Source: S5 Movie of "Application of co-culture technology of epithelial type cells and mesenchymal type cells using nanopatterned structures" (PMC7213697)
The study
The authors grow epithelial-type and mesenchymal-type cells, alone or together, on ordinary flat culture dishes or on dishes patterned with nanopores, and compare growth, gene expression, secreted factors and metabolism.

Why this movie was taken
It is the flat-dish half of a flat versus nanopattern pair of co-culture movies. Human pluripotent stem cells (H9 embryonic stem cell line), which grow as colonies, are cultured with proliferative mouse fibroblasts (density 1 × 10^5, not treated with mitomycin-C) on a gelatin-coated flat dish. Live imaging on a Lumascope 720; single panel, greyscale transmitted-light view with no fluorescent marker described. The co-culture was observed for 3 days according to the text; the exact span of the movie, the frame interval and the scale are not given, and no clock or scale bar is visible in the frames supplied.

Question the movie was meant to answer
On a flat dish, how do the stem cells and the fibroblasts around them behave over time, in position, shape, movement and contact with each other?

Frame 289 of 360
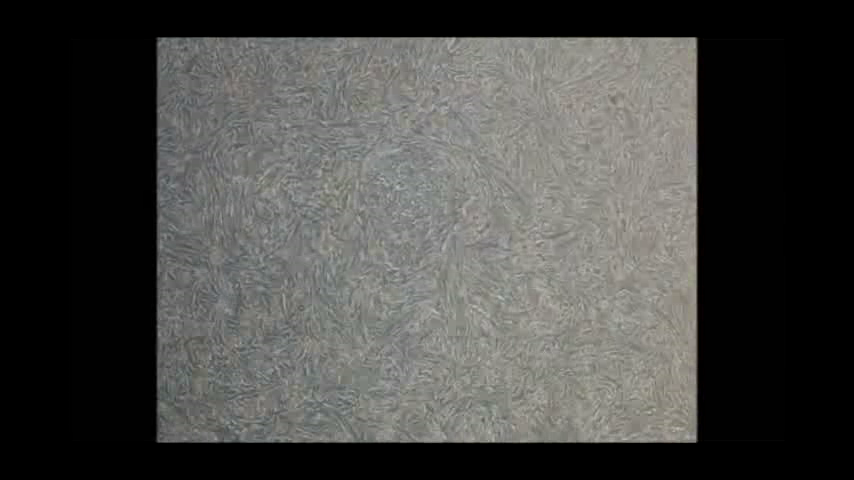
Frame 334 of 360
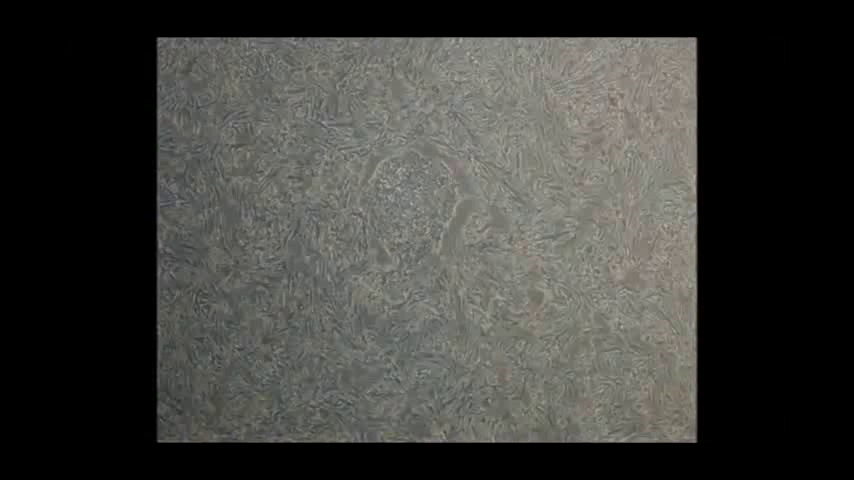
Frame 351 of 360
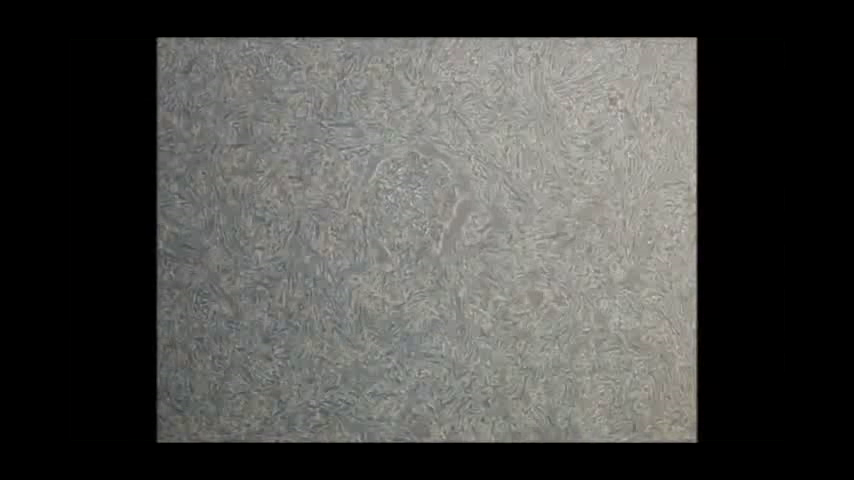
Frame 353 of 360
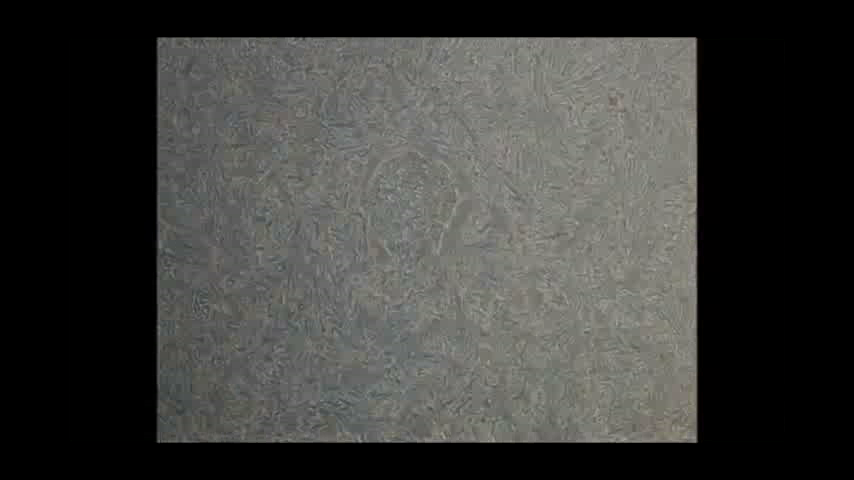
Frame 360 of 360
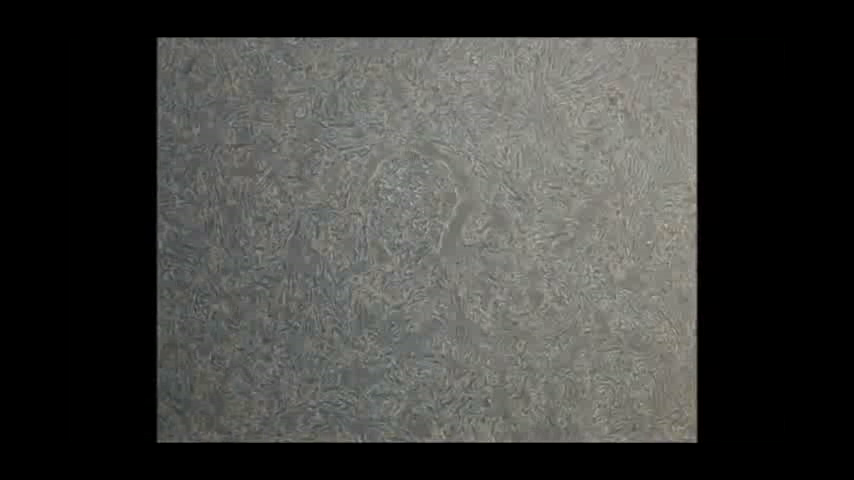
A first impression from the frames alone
The colony contracts as one sheet after its neighbours have stopped. Seen: the colony grows, stalls, then draws inward and gains a bright rim. A smooth strip opens beside its lower flank while the facing fibroblasts hold their places. My notes put the loss of traced area at about 30 per cent and record larger displacement near the edge than in the middle. Known: a connected, contractile epithelial sheet can retract when its tension exceeds its attachment to the substrate. Inference: force balance inside the colony, or its grip on the gelatin, changes late. Neighbours do not push it, because they do not move inward. This is a late dewetting-like transition after growth, not the steady expansion or overgrowth expected of a colony on feeders. Differentiation, death or loss of matrix could set it off.

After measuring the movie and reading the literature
Stem cell colony pulls inward after neighbours freeze
In the only flat-dish co-culture movie, the single stem cell colony shrinks by about a quarter in area well after the surrounding fibroblasts stop moving, and the paper already describes this sequence as fibroblast inactivity followed by the colony coming loose.

The cause cannot be tested here: there is no force, adhesion, height or survival measurement, and only one flat colony (1 of 1).

What is seen is solid. Between frames 261 and 349 the colony loses about a quarter of its area, while the surrounding ring changes by 0.4%. Other tracking settings give 26-28%. Inward movement rises from 0.6 px at the centre to about 5 px near the edge and is absent among the fibroblasts. The sheet moves together but not evenly: the right edge travels about 10 px, the lower left hardly at all. A bright rim forms and smooth gaps open on several sides. After about 333 everything is still.

The fibroblasts had stopped long before. Their texture turnover halves at frames 139-143, near and far alike, and nears its floor by about 190. The colony moves about 120 frames after that halving. With no frame interval, this cannot be put into hours.

Several measurements cut against a simple story. The colony did not merely grow and stall: its traced area first fell from 6006 to 3753 px by frame 65, then recovered. Its texture coarsened before it contracted, as deteriorating cells might. Three of four gap spots are smoother than either tissue, but no smoother than the early stem cell sheet, so thin cells may still cover the gap. The paper's Fig 2D shows flat, untreated colonies growing slowly to day 4, not shrinking.

The nanopore colony does not contract (0 of 1): it gains 5-6% over frames 301-445 and then levels off. Its fibroblasts stop at about 295, so the same delay would place contraction near 415-420, and the film ends at 451. The contrast is suggestive only. Fibroblasts alone on flat do not arrest.

Retraction of a cohesive colony with partly lost grip fits the geometry best. A failing culture is a serious trigger or alternative. 'Dewetting-like' describes the motion and does not establish its cause.

The source paper states that fibroblast inactivity on flat is followed by hPSC extrication, and that hPSCs detach and drop within three days in this movie. Dewetting through lower adhesion and higher tension is shown elsewhere in RAS-transformed epithelial islands. What remains new is kinetics and geometry from one colony. Repeating this with several flat colonies, and staining focal adhesions and viability, would decide whether it matters.

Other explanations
1. Shrinkage of dying or exhausted cells without active tissue tension. FOR: field-wide fibroblast arrest, earlier granularity, colour drift, everything still after 333. AGAINST: S6 arrests without shrinkage, though it may end too soon; colour may be white balance. 35% as main cause; as a trigger it is compatible with the favoured view.
2. Fibroblasts lying over the colony contract it. FOR: the paper says fibroblasts overlay hPSCs on flat, and traced area fell early. AGAINST: the moving texture is granular, not elongated; image quality cannot settle it. 12%.
3. Only the thick part withdraws and thin cells still cover the gap. FOR: gap texture matches that of the smooth early stem cell sheet. AGAINST: nothing decisive. 25%; a rival to a bare gap, not to inward motion.
4. Fibroblasts push late. AGAINST: radial motion outside is +0.03 to +0.13 px. Under 3%.
5. Drift, magnification or focus. AGAINST: outer ring +0.4% against -25%. Under 2%.
Rivals 1-3 overlap and do not sum to one.

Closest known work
Nearest: PMC7213697 (source, opened): same colony, same order (fibroblast inactivity, then extrication and detachment). Left as new: only kinetics and geometry, from one colony.
PMC8514103 (passages opened): RAS-transformed epithelial islands on soft gels retract by active dewetting with lower matrix adhesion and higher tension, prevented by ROCK or myosin II inhibition; same kind of cohesive retraction, different cells, trigger and substrate, and forces measured. It cites E-cadherin overexpression as priming dewetting; I did not read that original.
PMC11378474 (passages opened): review of epithelial wetting/de-wetting; general frame.
PMC2500174 (passages opened): Rho-ROCK-myosin maintains ES cell contacts, human included; machinery only.
PMC6398478 (not opened; search summary): epithelia detach from alginate tubes by contractile stress.

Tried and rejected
Drift, magnification and late pushing by fibroblasts were rejected by the still outer ring. Frozen frames: no consecutive frames were identical, and the colony moves while neighbours are still. The first S6 tracking used a wrong colony centre and was repeated with the right one, an injected compression and an outer ring. S1 fibroblasts alone on flat keep decorrelating (mostly 0.2-0.4), so arrest is not universal, but decorrelation is not comparable in size between movies. S3 has focus and lifting disturbances and is a poor comparison. The gap-texture test did not establish a bare gap. Nine literature searches showed no time-lapse of spontaneous hPSC retraction on proliferating feeders; weak evidence of absence. The earlier version's statement that the colony was only growing before 165 was untested; the test came out against it.

